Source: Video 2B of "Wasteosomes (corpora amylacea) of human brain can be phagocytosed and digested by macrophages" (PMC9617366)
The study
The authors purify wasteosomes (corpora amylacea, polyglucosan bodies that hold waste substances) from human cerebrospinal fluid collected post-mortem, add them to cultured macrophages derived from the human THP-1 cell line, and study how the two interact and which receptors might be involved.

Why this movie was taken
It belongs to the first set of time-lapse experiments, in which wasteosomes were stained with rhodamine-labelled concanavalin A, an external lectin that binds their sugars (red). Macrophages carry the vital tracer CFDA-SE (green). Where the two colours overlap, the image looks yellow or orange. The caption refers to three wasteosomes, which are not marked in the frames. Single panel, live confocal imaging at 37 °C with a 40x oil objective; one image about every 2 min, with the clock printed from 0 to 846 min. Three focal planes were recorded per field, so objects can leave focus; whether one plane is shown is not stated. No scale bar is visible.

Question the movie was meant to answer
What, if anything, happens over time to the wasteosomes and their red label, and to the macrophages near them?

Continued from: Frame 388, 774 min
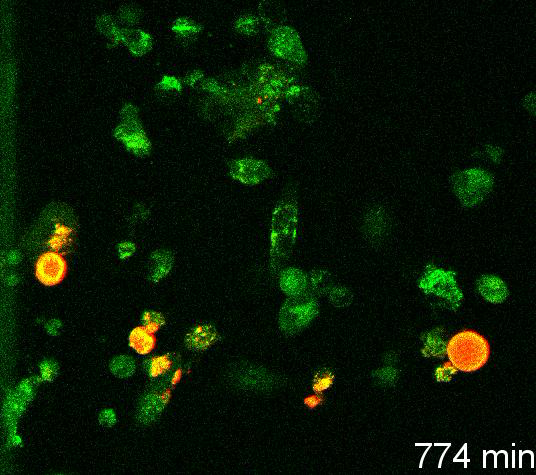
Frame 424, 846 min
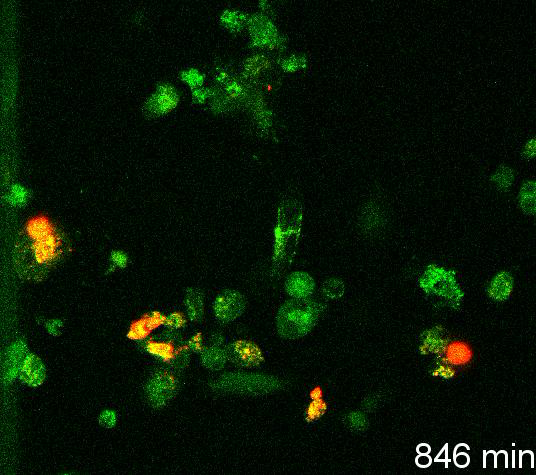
The macrophages keep stripping and passing on coat material, and by the end the two smaller bodies no longer show their round outlines. The third wasteosome moves onto its partner from 798 min. By 810 to 822 min it merges with the cell's label patch into a lumpy mass surrounded by dim cytoplasm, and by 846 min a rounded, lectin-dominated lobe lies on the patch's far side. The body has probably been rolled over or drawn into the macrophage; this is its closest approach to engulfment, but one plane cannot confirm it.

At the upper wasteosome, label rings a dark interior in its attached macrophage at 822 min, and neighbours share fragments. In the cell next to it, lectin specks at 832 to 834 min give way to a compact mass by 838 min, gathered by the cell or rising into focus. The sphere shrinks by 834 min, then becomes an elongated mass joined to the neck, suggesting traction on a weakened body.

The largest wasteosome's late shrinkage and lectin-dominated look match its earlier focal dips, so focus may exaggerate the other losses. The label-filled macrophage still holds its particle, now on its opposite side, supporting a tether. Coat transfer is clear; digestion of the cores is not shown.

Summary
Macrophages crawl, grip targets through surface receptors and pull with actin. Facing wasteosomes about as large as themselves, they mostly worked on the surface instead of swallowing the body whole. Contact existed at 0 min. From 116 to 120 min, a small macrophage emerged on the upper wasteosome's far side bearing concanavalin A patches, and at 174 min a lectin-rich neck still joined them. By 286 min a labelled clump sat apart from the ragged sphere, and macrophages carried it off by 356 min. At 410 to 420 min several cells drew the sphere's surface into a point. At 472 min the sphere abruptly left view, leaving stripped label on a granular cell, but by 500 min it was back; by 686 to 774 min it measured about a tenth narrower than at the start. Lectin strands broke among neighbouring cells by 744 to 774 min. The third wasteosome repeatedly left focus, then merged with its partner's label patch from 810 min. The largest stayed round and regained its starting width at 730 to 774 min, although its attached cells acquired label from about 260 min. By 846 min several macrophages carried lectin label.

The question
The movie answers partly. It clearly shows lectin label leaving wasteosomes and collecting in or on nearby macrophages (116–174, 260–286, 400–420 and 474 min), with labelled pieces later spread among several cells (774–846 min). The label probably marks stripped surface material, although concanavalin A could have detached from the sugars or promoted adhesion itself. In the study's companion movie with a dye other than concanavalin A (AF555-NHS), a macrophage near the body also becomes speckled with that dye, so lectin detachment is unlikely to explain everything. Cores often persisted, and several apparent disappearances reversed with focus. The upper body deformed and perhaps shrank slightly before its outline was lost at the end, and the third may have been engulfed by 846 min. Neither engulfment nor digestion is proven: one plane cannot show enclosure, and no lysosomal marker or macrophage-free control is shown.

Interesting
1. Coat material seems to pass between macrophages. Opposing cells stretch it into strands that break, and neighbours hold the pieces (600–774 min). This could share a load too large for one cell. Confidence is moderate; mixing macrophages with two different tracers, tracking label in three dimensions and inhibiting actin or myosin would test it.

2. A lectin-rich particle follows one migrating macrophage from about 370 min to the end, even changing sides. A thin membrane tether or sticky sugar thread could hold it. Confidence is moderate; a membrane dye with high-resolution imaging, then cutting the link by laser, would test it.

3. The largest wasteosome stays round despite repeated contact, while the upper one deforms. Resistance could reflect size, sugar composition, bound opsonins or simply fewer cells pulling. Confidence is high that outcomes differ before the end, but low on the cause. Many wasteosomes should be compared in three dimensions, with coat composition and contact number measured, using a label other than concanavalin A.

